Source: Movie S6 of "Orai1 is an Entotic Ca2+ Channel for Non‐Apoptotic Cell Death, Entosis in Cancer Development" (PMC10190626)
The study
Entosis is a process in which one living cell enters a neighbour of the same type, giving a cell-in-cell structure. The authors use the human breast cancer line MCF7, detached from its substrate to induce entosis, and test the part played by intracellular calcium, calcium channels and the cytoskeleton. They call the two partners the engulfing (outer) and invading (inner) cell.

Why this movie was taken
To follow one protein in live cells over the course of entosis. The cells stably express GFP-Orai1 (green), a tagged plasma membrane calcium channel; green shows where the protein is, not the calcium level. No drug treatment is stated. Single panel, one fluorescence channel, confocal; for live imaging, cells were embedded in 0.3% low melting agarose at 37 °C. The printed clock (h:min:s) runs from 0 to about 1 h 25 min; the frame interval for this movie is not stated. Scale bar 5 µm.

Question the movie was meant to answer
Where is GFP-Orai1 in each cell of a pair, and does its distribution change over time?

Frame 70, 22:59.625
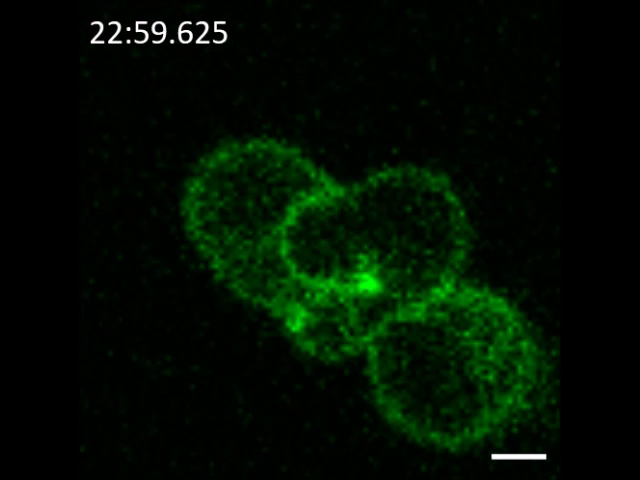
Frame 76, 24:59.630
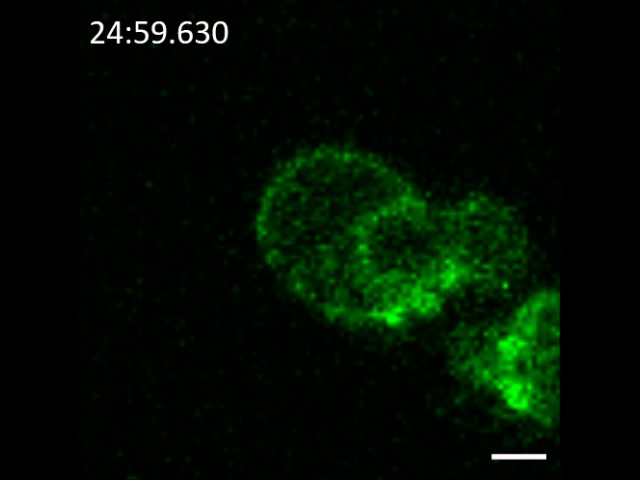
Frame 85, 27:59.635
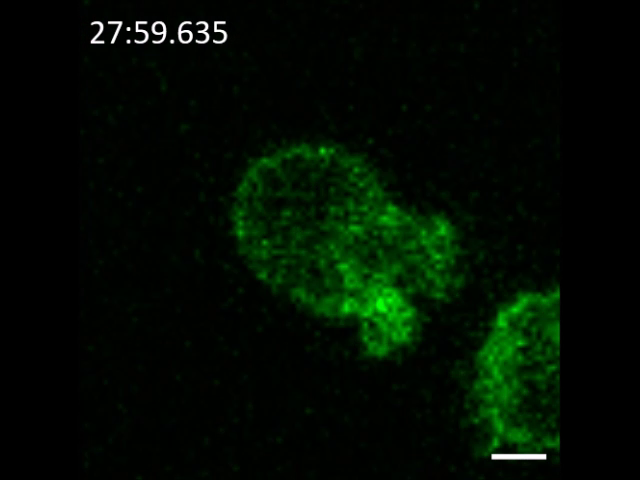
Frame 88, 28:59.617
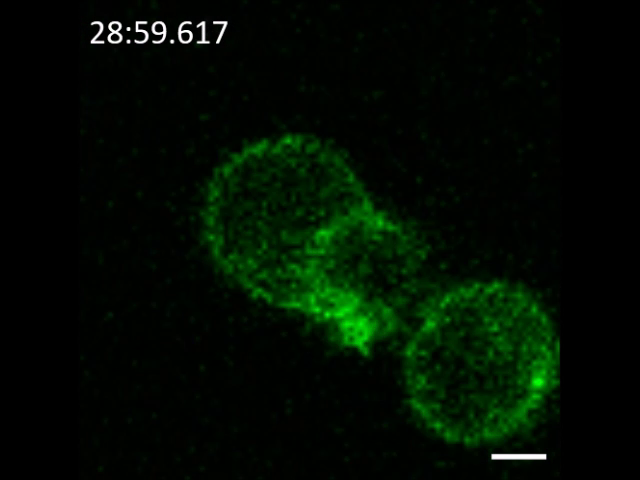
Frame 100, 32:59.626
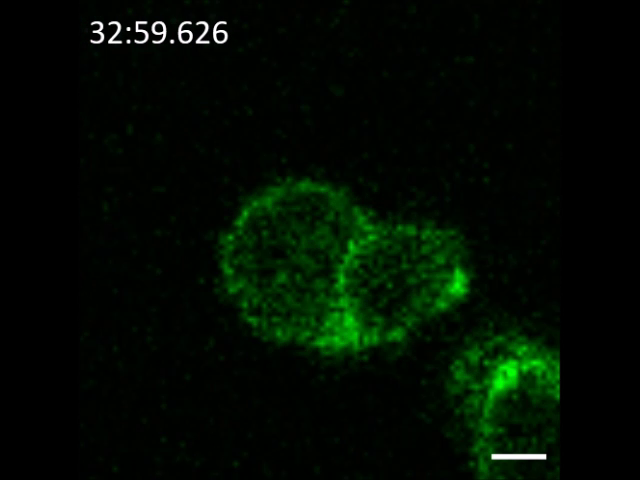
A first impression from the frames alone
Third cell approaches and retreats in repeated cycles, with bleb-like lobes in the retreat phases, and the rhythm slows and shrinks. The notes treat each approach and departure separately, but together they look like an oscillation. The third cell lies nearest the pair at about 23, 31, 38, 47, 59 and 70 min, and far from it at about 25-27, 33-35, 41-43, 51, 65 and 80-82 min. The cycle lengthens from roughly 7-9 min to 11-12 min or more. The swing of its near edge falls from about 10 µm to about 5 µm, estimated from the sheets. Bleb-like lobes or bridges on the side facing the pair accompany the early retreats (25-27, 33-35, 41-43 and 51 min), and the close positions mostly show a rounded cell. From about 31 min the pair holds nearly the same field position, so simple lateral drift does not explain this. Inference: a cortical contraction cycle could move cytoplasm into a polar lobe and back, shifting the cell body the opposite way. Rounded, detached cells can show cortical oscillations that depend on actomyosin and calcium, so the rhythm may share machinery with entosis. Rolling or periodic focus change remains possible.

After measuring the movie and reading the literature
Bystander cell swings repeatedly; bulge may circle it
One rounded tumour cell beside a cell-swallowing pair swung toward and away from it six times in an hour, first about every eight minutes and later more slowly, and in two of those swings a large surface bulge appeared to travel round the cell with the cell body on the opposite side.

The boldest claim, a lobe circling the cell, rests on one cell and two of six swings. Tests of circulation against phase-randomised surrogates did not support it with hand-assisted centres (p=0.18), and no 3D, myosin, calcium or drug data exist.

The first reader's simpler observation holds. A rounded MCF7 cell beside the entotic pair was nearest it at 23, 30, 38, 47, 59 and 74 min, so intervals were 7, 8, 9, 12 and 15 min. Measured from the pair, outward swings fell only from about 7-8 to 5-6 µm; the larger early values in field coordinates depend on body centres placed partly outside the image. The rhythm beats matched first-order noise even when the best of 31 windows is allowed for (p=0.0007 hand-assisted, 0.004 automatic centres). Slowing has no formal test.

Two details of the reader's account need change. The pair was not fixed: the engulfing cell moved about 9 µm between 31 and 38 min, and vertical steps of pair and third cell are partly shared. And lobes face the pair in only three or four of six retreats; they also form on other sides. From 29 to 43 min they appear in order right, top, left, bottom, right, top, left, with the compact body opposite. Relative to the pair the body made 2.0 counter-clockwise turns at 29-47 min, every step in one direction, with either set of centres. A fit-free measure agreed in balanced settings, but three of four wider ones gave less than one turn. The first swing has no agreed direction, and the last part turns the other way or not at all.

The best-supported reading is active cycling of a large cortical lobe (about 0.75), circulating during two swings (about 0.55). A to-and-fro lobe (0.2) or rolling and focus change (0.15) remain. Pair area does not follow the swings after 29 min, but it does when 22-28 min is included. Cause, and any part for actomyosin, calcium or Orai1, is inference.

No other movie offers a usable test. The paper uses this movie for channel position in the pair; Figure 4, Figure S7 and the text do not treat the third cell. The nearest opened papers describe Orai1 calcium in blebs and 2 min blebs of invading cells. Lobe cycling in rounded cells is a known kind of behaviour; what is left is one new example.

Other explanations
1. Lobe that extends and retracts along one line, as the reader implied (about 0.2): fits 22-28 min, whose direction is not resolved, and possibly after 48 min; does not fit the ordered lobe sides and vertical motion at 29-47 min.
2. Rolling or focus change (about 0.15): a single slice cannot exclude it. Against it, pair area does not follow distance at 29-47 (r=-0.10) or 48-85 min (-0.11). For it, r=-0.42 when 22-28 min is included, when pair segmentation jumps from 330 to 193 µm² and the invading cell looks blurred by eye; merging with the third cell explains part of that. Fitted third-cell radii hit the search limits, so they give no focus test.
3. Stage drift (about 0.03 as the cause of the swings): horizontal steps are unrelated at 21-47 min, but vertical steps are partly shared, so some vertical motion is common.
4. Pull or push by bridges to the pair (about 0.05): bridges at 49-52 and about 65-68 min come after the largest swings.
5. Irregular motion: unlikely for the early phase (p=0.0007-0.004); quite plausible after 48 min, which was not tested alone.
6. Dying cell: not tested; a membrane outline remains to the end.

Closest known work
Nearest opened: PMC7817837 (keyword passages only): STIM-Orai1 calcium entry in expanding and retracting blebs of DLD1 cells. Same channel and blebs; no travelling lobe or body swing in the passages seen.
PMC4091095 (passages): entosis in MCF10A, invading cell with 60-100 blebs and a bleb cycle of about 2 min. Differs: many small blebs in the invading cell, not one large lobe at about 8 min in a bystander.
PMC9337749 (reference list passage only): lists Paluch 2005 on shape oscillations after cortical actomyosin breakage, not opened.
Search abstracts only: PMC4328143, PMC4632591, which calls blebbing oscillatory.
From memory, untested: circus movements and cortical oscillations in detached cells; searches in checks returned no open paper on them.
Left as new: only this example in a bystander MCF7 cell with GFP-Orai1, its timing and slowing.

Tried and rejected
Path-smoothed tracking penalised real jumps and lost the body at 25-28, 33-36 and 42-44 min. Surrogate tests did not prove circulation, and wide fixed-centre settings gave fewer than one turn in 3 of 4 cases. Rotation for the whole movie was rejected: 66-85 min turns the other way or not at all. The first overview tracking run gave no output; its replacement cannot discriminate. I withdraw my earlier statements that the pair hardly moved, that a constant third-cell radius argued against focus change, and that the pair was known to show no focus cycle. No formal trend test of slowing or shrinking: five intervals. Pair segmentation is faulty at about 23-28 min.

